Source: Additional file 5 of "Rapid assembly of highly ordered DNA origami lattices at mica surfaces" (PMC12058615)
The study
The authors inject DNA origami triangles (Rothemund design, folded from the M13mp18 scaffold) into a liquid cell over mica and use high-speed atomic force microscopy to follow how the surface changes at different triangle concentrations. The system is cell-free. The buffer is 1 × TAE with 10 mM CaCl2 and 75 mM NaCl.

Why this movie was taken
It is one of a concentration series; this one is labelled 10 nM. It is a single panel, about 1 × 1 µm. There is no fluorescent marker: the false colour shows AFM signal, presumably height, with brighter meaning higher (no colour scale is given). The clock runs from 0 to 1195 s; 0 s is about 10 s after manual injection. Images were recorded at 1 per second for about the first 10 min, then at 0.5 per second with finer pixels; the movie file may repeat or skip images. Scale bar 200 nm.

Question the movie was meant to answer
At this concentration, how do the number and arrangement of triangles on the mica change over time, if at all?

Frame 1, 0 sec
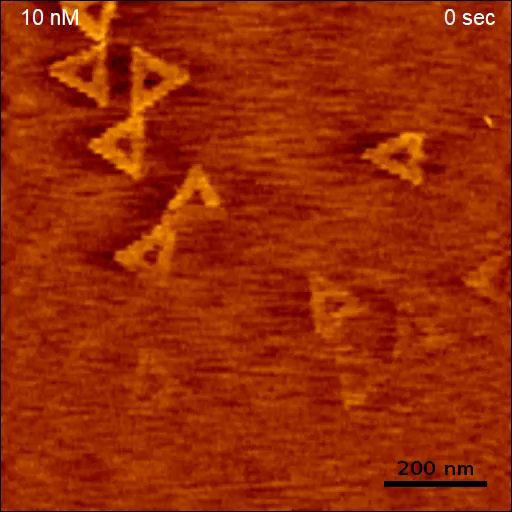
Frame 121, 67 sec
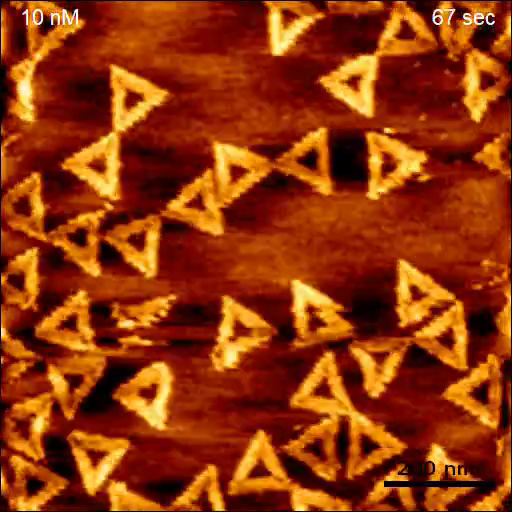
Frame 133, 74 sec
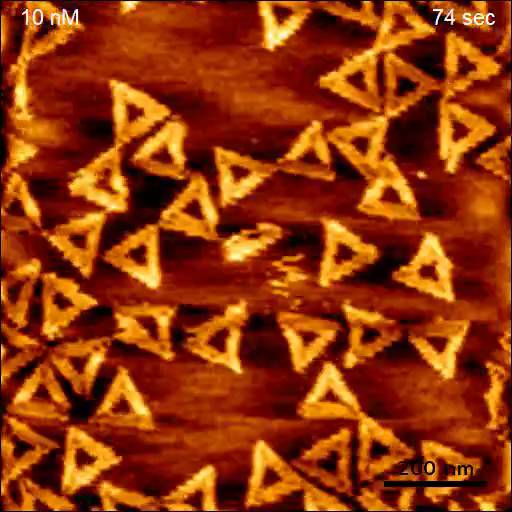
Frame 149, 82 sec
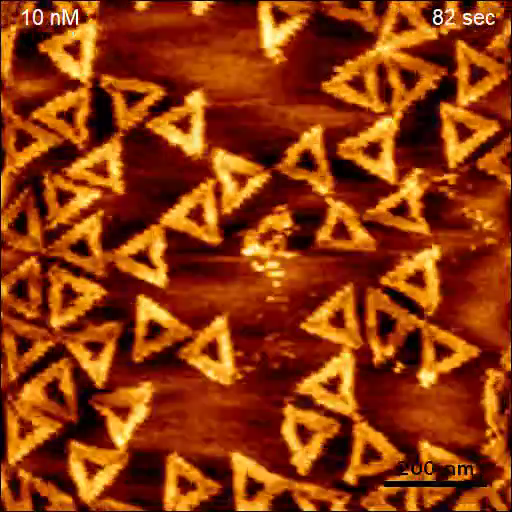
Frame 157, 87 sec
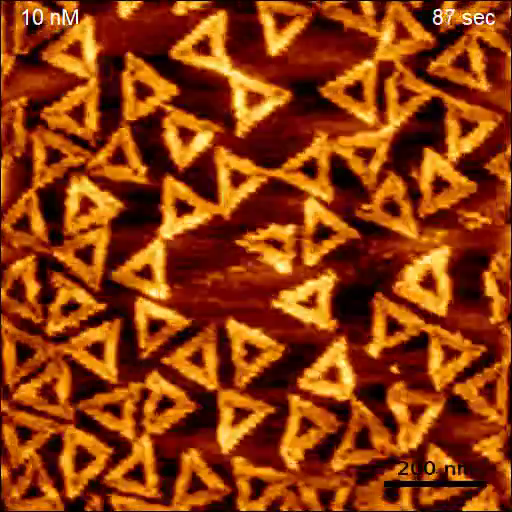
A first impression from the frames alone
Net adsorption speeds up as free mica runs out. Seen: about 20 triangles at 1 s, about 40 at 67 s, 60 or more at 89 s and near closure by 107 s. The net rate is therefore about 0.3 per s over the first minute and several-fold higher between about 82 and 107 s. Established: simple Langmuir or random sequential adsorption from a well-mixed solution should slow as sites fill. Inference: neighbours may lengthen residence time (cooperative capture), a dense 2D phase may be spreading in, or the manually injected bulk may still be mixing and reaching the surface. The counts are approximate, but the acceleration is larger than the counting uncertainty.

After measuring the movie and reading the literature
DNA triangles fill the last bare mica faster
In this one recording, DNA triangles settling on mica do not slow down as the surface fills but arrive several times faster after about 70 s until the layer closes; an uneven supply after hand injection is the likeliest but untested cause.

What is untested comes first: nobody measured the triangle concentration above this spot, and there is no premixed or flow-exchanged repeat. The cause below is inferred.

Seen. From a solution of constant concentration, DNA origami triangles should cover mica ever more slowly as free sites vanish (established knowledge). In this 10 nM movie (one field, one injection) they do the reverse. A triangle detector checked by overlay gives 17 at 7 s, 35 at 67 s, 53 at 84 s, 92 at 100 s and 117 at 107 s, then about 120. The net rate goes from 0.34 to 2.4 per s; the ratio is 7 to 11 at four of four thresholds. The authors' own curve agrees. The speed-up starts at about 70 s, when most triangles are still to land.

Repeat. All four other movies end with a rise after a slower stage, but only 4 nM also starts slowly; 6, 8 and 12 nM fill fast, pause, then close. The simple form "slow then fast" is thus two of five.

Cause. At 10 nM, landings rise about eightfold at the looser threshold and fivefold at the stricter, while departures stay low. Convergence of tracked triangles explains 18% of the density rise here and 0-28% elsewhere. From 6 to 12 nM the burst comes at similar times but different coverage, which points to supply. The authors injected by hand, propose a gradually rising local concentration, and saw severe delay with a small-volume injection. With an assumed diffusion coefficient, still solution would deliver less than observed, so I infer convection or a concentrated stream.

Against. The 4 nM lag fits no common mixing clock. At the stricter threshold landings rise into the burst in three of four tracked movies; at 8 nM fewer departures, not more landings, carry it. Neighbour stabilisation is therefore open: within images, departing triangles have fewer neighbours in four of four movies at the stricter threshold, but significantly so in none of four at the looser one.

Source and literature. Figs 1-3 and S1-S4 were all viewed. Fig. 2a plots the curves and the text offers rising concentration, but the text read does not remark on acceleration or pauses. Nearest other papers opened, PMC9853508 and PMC4560778, concern order, mobility and exchange. The observation is sound; its likeliest cause is ordinary. A premixed repeat, with an unscanned area imaged at about 90 s, would decide.

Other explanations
1. Cooperative capture or density threshold, about 30% as main cause. FOR: in the 10 nM movie departures were 10/301 triangle-images with 0-1 neighbours against 17/1584 with 2 or more (Fisher p 0.006); new triangles appear beside neighbours more than random free points do (3.8 v 2.3; 2.8 v 2.0 at the stricter threshold); within-image permutation at the stricter threshold shows departing triangles have fewer neighbours in 4 of 4 movies (p 0.002 or less); at the stricter threshold per-triangle departures are lower in the burst than in the preceding stage at 8 and 12 nM; 2 nM stays sparse at 600 s. AGAINST: at the looser threshold the same within-image test is not significant in 4 of 4 movies (p 0.057, 0.43, 0.13, 0.60 for 10, 6, 8, 12 nM), so it depends on detection; isolated v neighboured counts at 6 nM are 1/65 v 59/3351, no difference; burst coverage is not fixed; in the 10 nM movie the departure change is too small. Side-steps can look like landings at 1.67 s steps.
2. Dense layer pushed or drifting in from outside, about 10%. FOR: edges and bottom lead (58 v 41 per field at 80 s; bottom 92 s, top 104 s to 70%). AGAINST: measured convergence explains 18% of the rise at 10 nM, 14% at 6, 0% at 8, 28% at 12 nM. Fast hops escape this test.
3. Tip sweeping keeps the sparse phase down until crowded, up to 5% as main cause. Streaked fragments and a sparse centre fit; untestable, as no unscanned area was imaged early and Figs 3 and S4 show only closed layers.
4. Detector or display artefact, below 2%: four thresholds, visual check and the authors' counts agree.

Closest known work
Nearest: PMC12058615 (source, opened): same data, coverage curves plotted, rising local concentration proposed. Left as new: the measured acceleration, the pause before the final rise, landing and departure counts, and the flux and compression checks.
PMC9853508 (opened in part): same triangle system; order rises during about 30 min to closure, sodium tunes mobility and desorption; no accelerating coverage in passages read.
PMC4560778 (opened, passages): DNA origami on lipid bilayers by HS-AFM, reversible salt-dependent adsorption; different surface, no rate-versus-coverage analysis in passages read.
PMC7496922 (abstract only): HS-AFM tip can disrupt binding on DNA origami.
Six searches found no report of this acceleration for DNA origami; sigmoidal adsorption in general is established knowledge.

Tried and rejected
Repeated frames: none. Threshold artefact for the net rate: ratio 7-11 at 4 of 4 thresholds. Edge effect: inner counts agree. Stage drift: a few pixels after the first 20 s. Purely lateral compression: 0-28% of the rise in 4 movies. Falling departures as main cause at 10 nM: not supported; at 8 nM it cannot be rejected at the stricter threshold. Fixed coverage trigger: 45-86 triangles across 6-12 nM. Common mixing clock: fails at 4 nM. Neighbour stabilisation: threshold-dependent, left open. Landings and departures were not tracked at 4 nM. Unscanned-area comparison: not possible early.

